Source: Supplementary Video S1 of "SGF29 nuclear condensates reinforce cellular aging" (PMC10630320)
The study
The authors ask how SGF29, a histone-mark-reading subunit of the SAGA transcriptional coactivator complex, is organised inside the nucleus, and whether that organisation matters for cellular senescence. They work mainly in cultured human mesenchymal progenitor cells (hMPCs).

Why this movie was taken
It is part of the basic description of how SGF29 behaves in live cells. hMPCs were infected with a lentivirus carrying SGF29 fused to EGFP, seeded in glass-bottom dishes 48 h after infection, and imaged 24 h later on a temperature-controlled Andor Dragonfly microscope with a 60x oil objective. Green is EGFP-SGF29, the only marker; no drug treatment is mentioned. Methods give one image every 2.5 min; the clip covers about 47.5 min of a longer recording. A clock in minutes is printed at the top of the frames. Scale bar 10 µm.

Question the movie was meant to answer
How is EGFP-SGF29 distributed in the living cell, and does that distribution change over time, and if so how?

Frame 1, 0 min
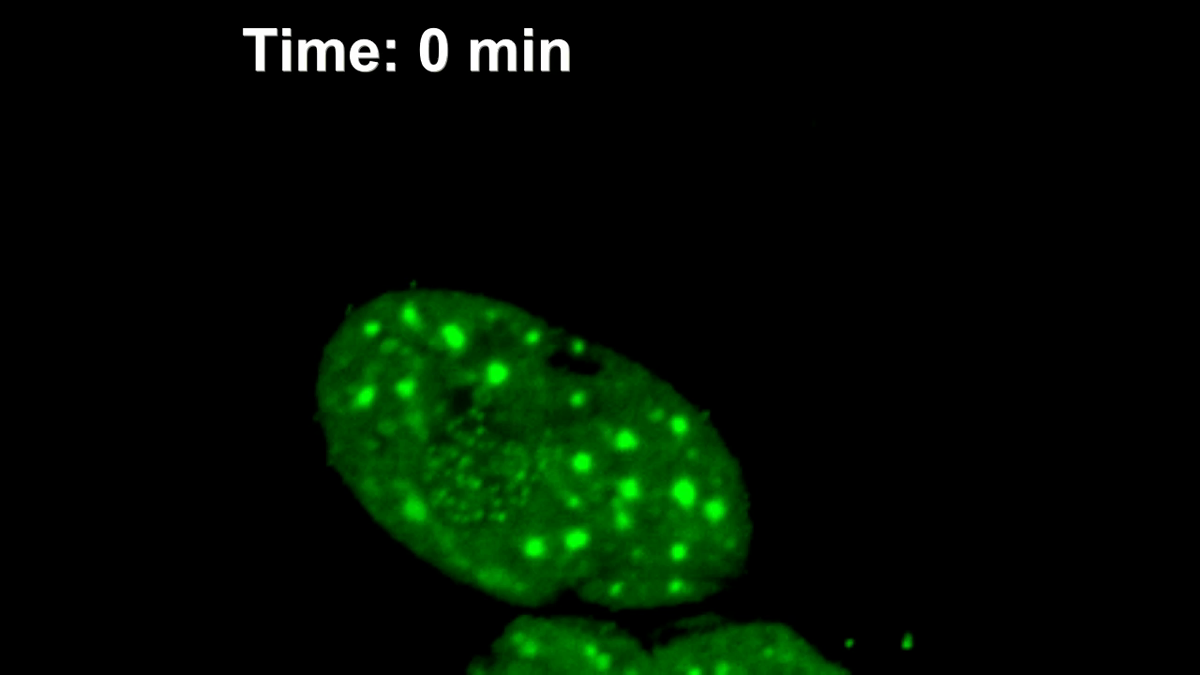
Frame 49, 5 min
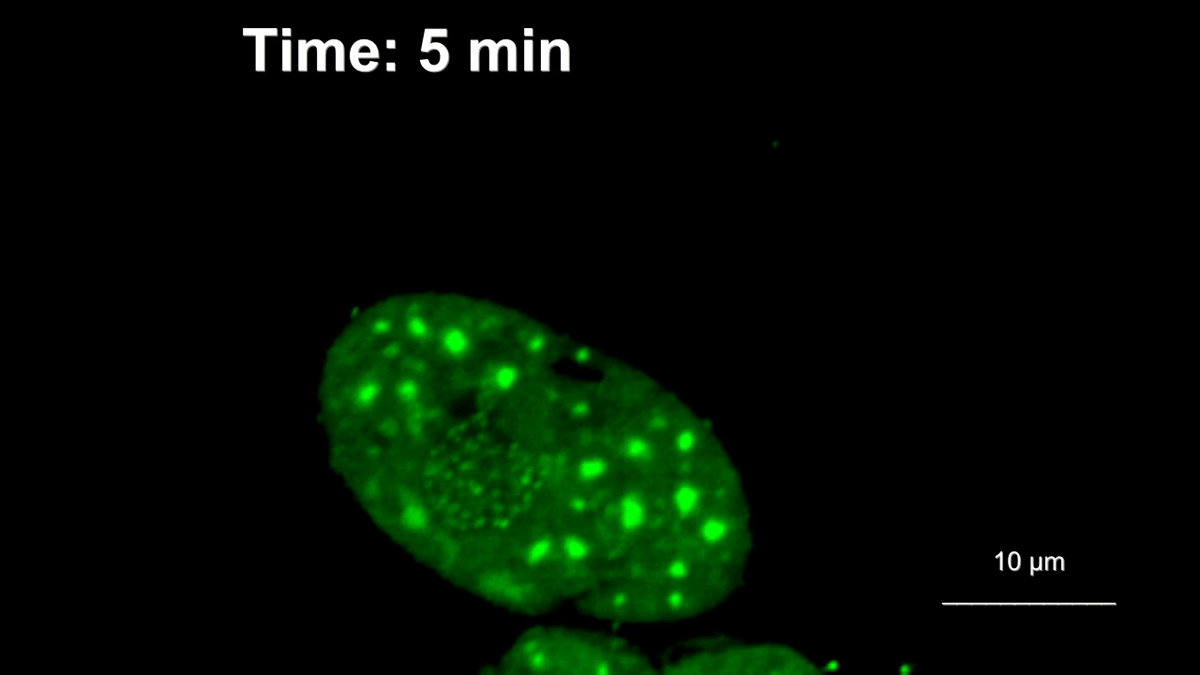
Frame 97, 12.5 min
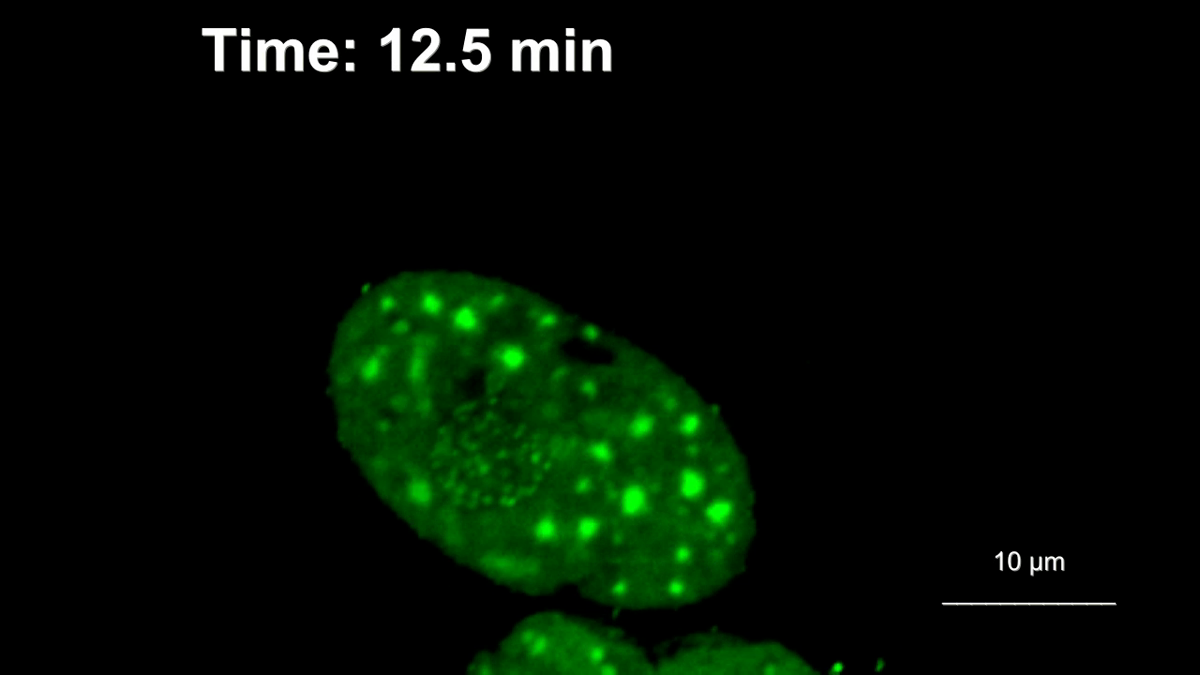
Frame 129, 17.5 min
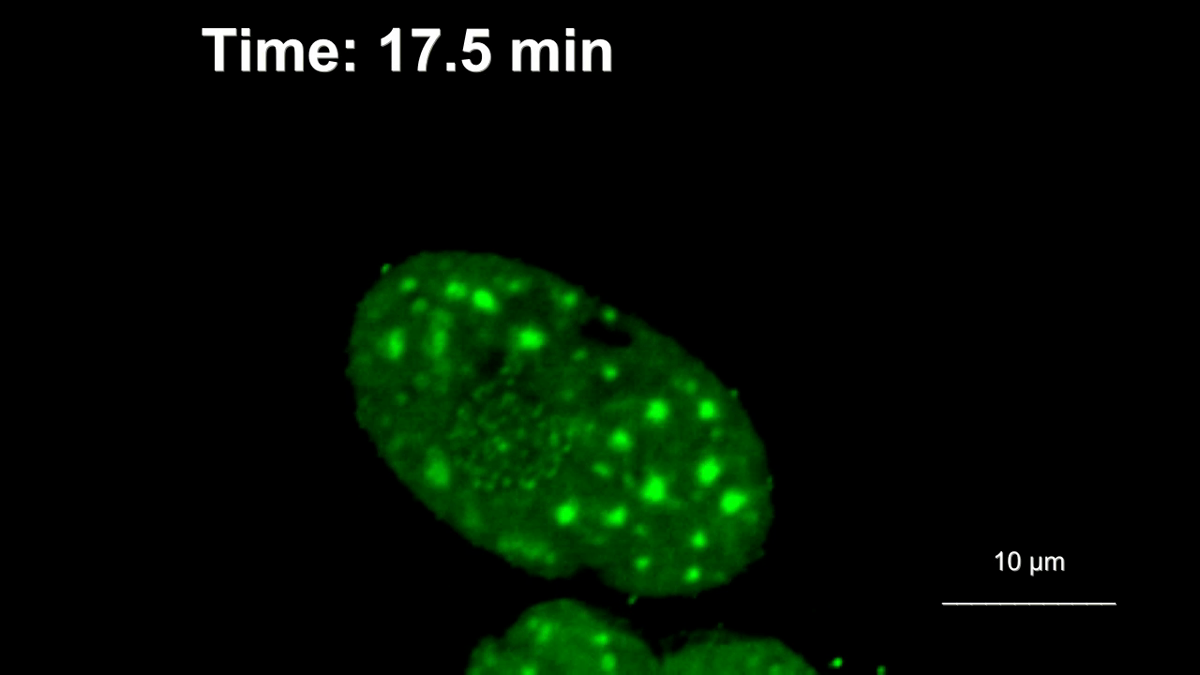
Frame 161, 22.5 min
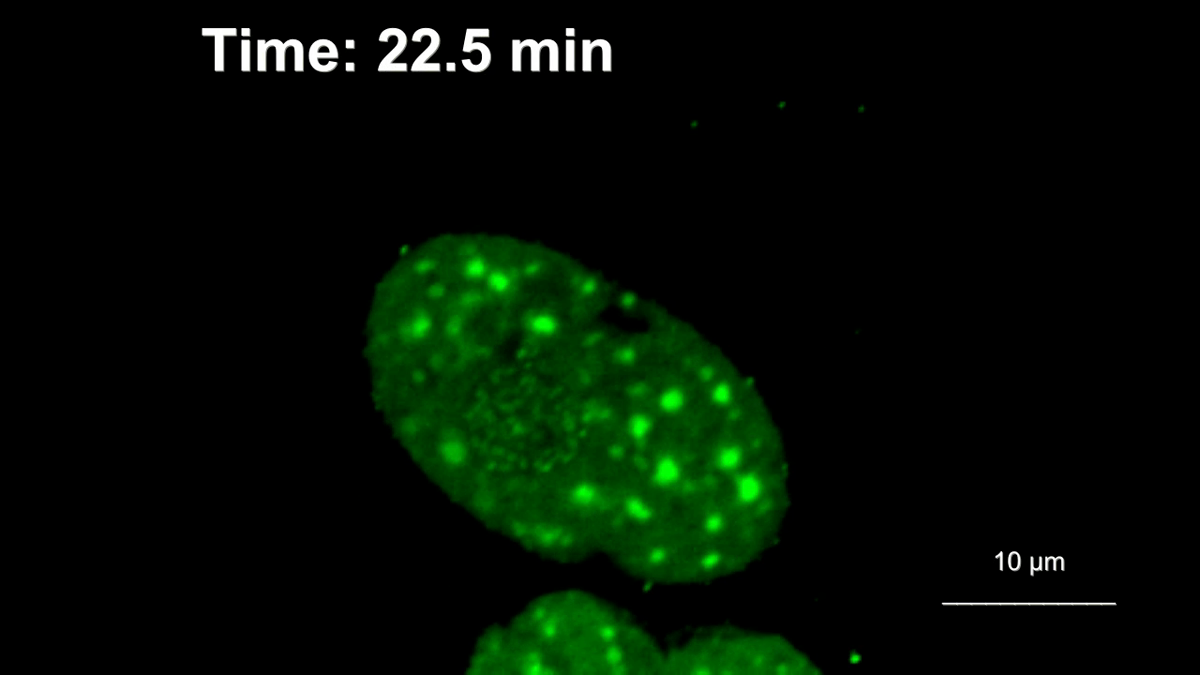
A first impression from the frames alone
A second SGF29 organisation: a territory of many tiny, evenly sized granules that never coarsen next to bodies that fuse. Seen: dozens of puncta far smaller than the large bodies fill a territory several micrometres wide on a dimmer background, stay separate for the whole clip and lose contrast after about 17.5 min. Established: nucleoli contain many small fibrillar-centre units held apart within a larger body. Inference: SGF29 may mark anchored sites inside a nucleolus, which would raise the question of a role near rDNA. Alternatively this is chromatin-bound SGF29 or a grazing section of the lower or upper envelope. One protein showing coarsening and non-coarsening assemblies in one nucleus suggests different scaffolds.

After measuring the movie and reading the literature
SGF29 granules sit on nucleolar treacle dots
Besides large blobs that fuse, tagged SGF29 forms a patch of dozens of tiny dots that show no visible coarsening over 47 minutes, and the paper's own supplementary staining shows, in one fixed cell, that such dots coincide with treacle, a protein of the ribosomal-gene centres inside the nucleolus.

In one live nucleus EGFP-SGF29 takes two forms: bright nucleoplasmic bodies, some of which merge as the authors describe, and a rounded patch about 6-7 um wide of fine dots on a dimmer background. The dots are real. In 19 of 19 steps, 74-92% are found again within 0.29 um, against 22-31% after rotation. No large body appears among them, and the brightest dot does not grow.

Three parts of the first description must be narrowed. Constant number depends on threshold: 44 to 42 at a low one, but 36 to 20 and 25 to 4 at stricter ones, because the dots fade. Spacing is not distinguishable from random blobs seen through the same detector. Even size is weak near the resolution limit. So 'no visible coarsening' in one plane, at 2.5-min steps, is as far as the movie goes, and slow fading could hide merging.

Two granular patches are visible in the only other hMPC movie, Video S2, although my box measurements there do not separate them clearly from control regions.

The identity is settled mainly by the paper. In Supplementary Fig. S8e, one fixed WT nucleus has the same patch, with granules coinciding with TCOF1 (treacle); large bodies do not. One R207P nucleus keeps TCOF1 dots without green granules. Faint stipple fills the DNA-poor nucleolus in S5d and S7d, including in the H3K4me3-binding mutant D194A, while GCN5 is absent there. The Discussion proposes that SGF29 acts in rDNA transcription through TCOF1 and Pol I. That the filmed patch is a nucleolus remains inference, since this cell has no co-stain.

Given that identity, lack of coarsening is expected. Fibrillar centres are described as stable unless pre-rRNA transcription is inhibited (PMC10630424, abstract only), and treacle itself shows separate fibrillar centres or large condensates depending on expression (PMC11996177, opened). SGF29 as a client of that scaffold is plausible and untested.

Fading is seen: relative contrast holds at 0.11-0.13 to 17.5 min, then drops to 0.084, with control texture and edge sharpness unchanged. A local focal shift is the simplest cause. Real loss is not excluded without a z-stack.

The observation stands and the first reader's nucleolar reading is right, but the source supplement already shows it. What is left is a one-nucleus time course that behaves as fibrillar centres are known to. I score it low.

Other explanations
1) Envelope or pore section, about 4%. For: small dots on the nuclear rim in this movie, no z-stack. Against: look-alike patch matches TCOF1 in 1 of 1 nucleus and lies in DNA-poor voids. 2) Chromatin-bound SGF29 or small nucleoplasmic condensates, about 3%. For: similar weak texture exists in control nucleoplasm (0.5-0.9 peaks/um2). Against: the H3K4me3-binding mutant D194A still shows faint nucleolar stipple in the S7d nucleus, so binding to that mark does not seem needed. 3) Processing artefact, about 1%. For: display-scaled, compressed frames. Against: persistence in 19 of 19 steps and look-alike images from another microscope. 4) For fading only: true loss of SGF29 from the granules, about 20%; bleaching alone unlikely because control texture is unchanged.

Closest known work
Nearest: PMC10630320 (source, opened): same granules with TCOF1 in a fixed cell and the rDNA proposal; what is left is the live time course in one nucleus. PMC11996177 (opened): tagged treacle marks separate fibrillar centres at low expression and makes large extranucleolar condensates, with fusion recorded, at high expression; same two settings for one protein, but treacle rather than SGF29, and mainly in different cells. PMC10630424 (search abstract only): fibrillar centres are stable and do not grow unless pre-rRNA transcription is inhibited; no SGF29. PMC3646882 (abstract opening only): PCAF recruited to active rRNA promoters; no SGF29 imaging. PMC5708645 (abstract opening only): fibrillar centres gather on actinomycin D.

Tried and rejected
Scripts in checks failed and were rewritten. Whole-nucleus values at 5 and 10 min were ignored because masks merged with the neighbour. Regular spacing: rejected after a random-blob null; that null detected only 26-32 peaks, fewer than the 44 observed, so it is imperfect. Constant granule number: rejected as a claim because it depends on threshold. Global defocus as cause of fading: not supported. Numerical contrast of S2 patches against control boxes: inconclusive. Searches found no earlier SGF29-nucleolus report.

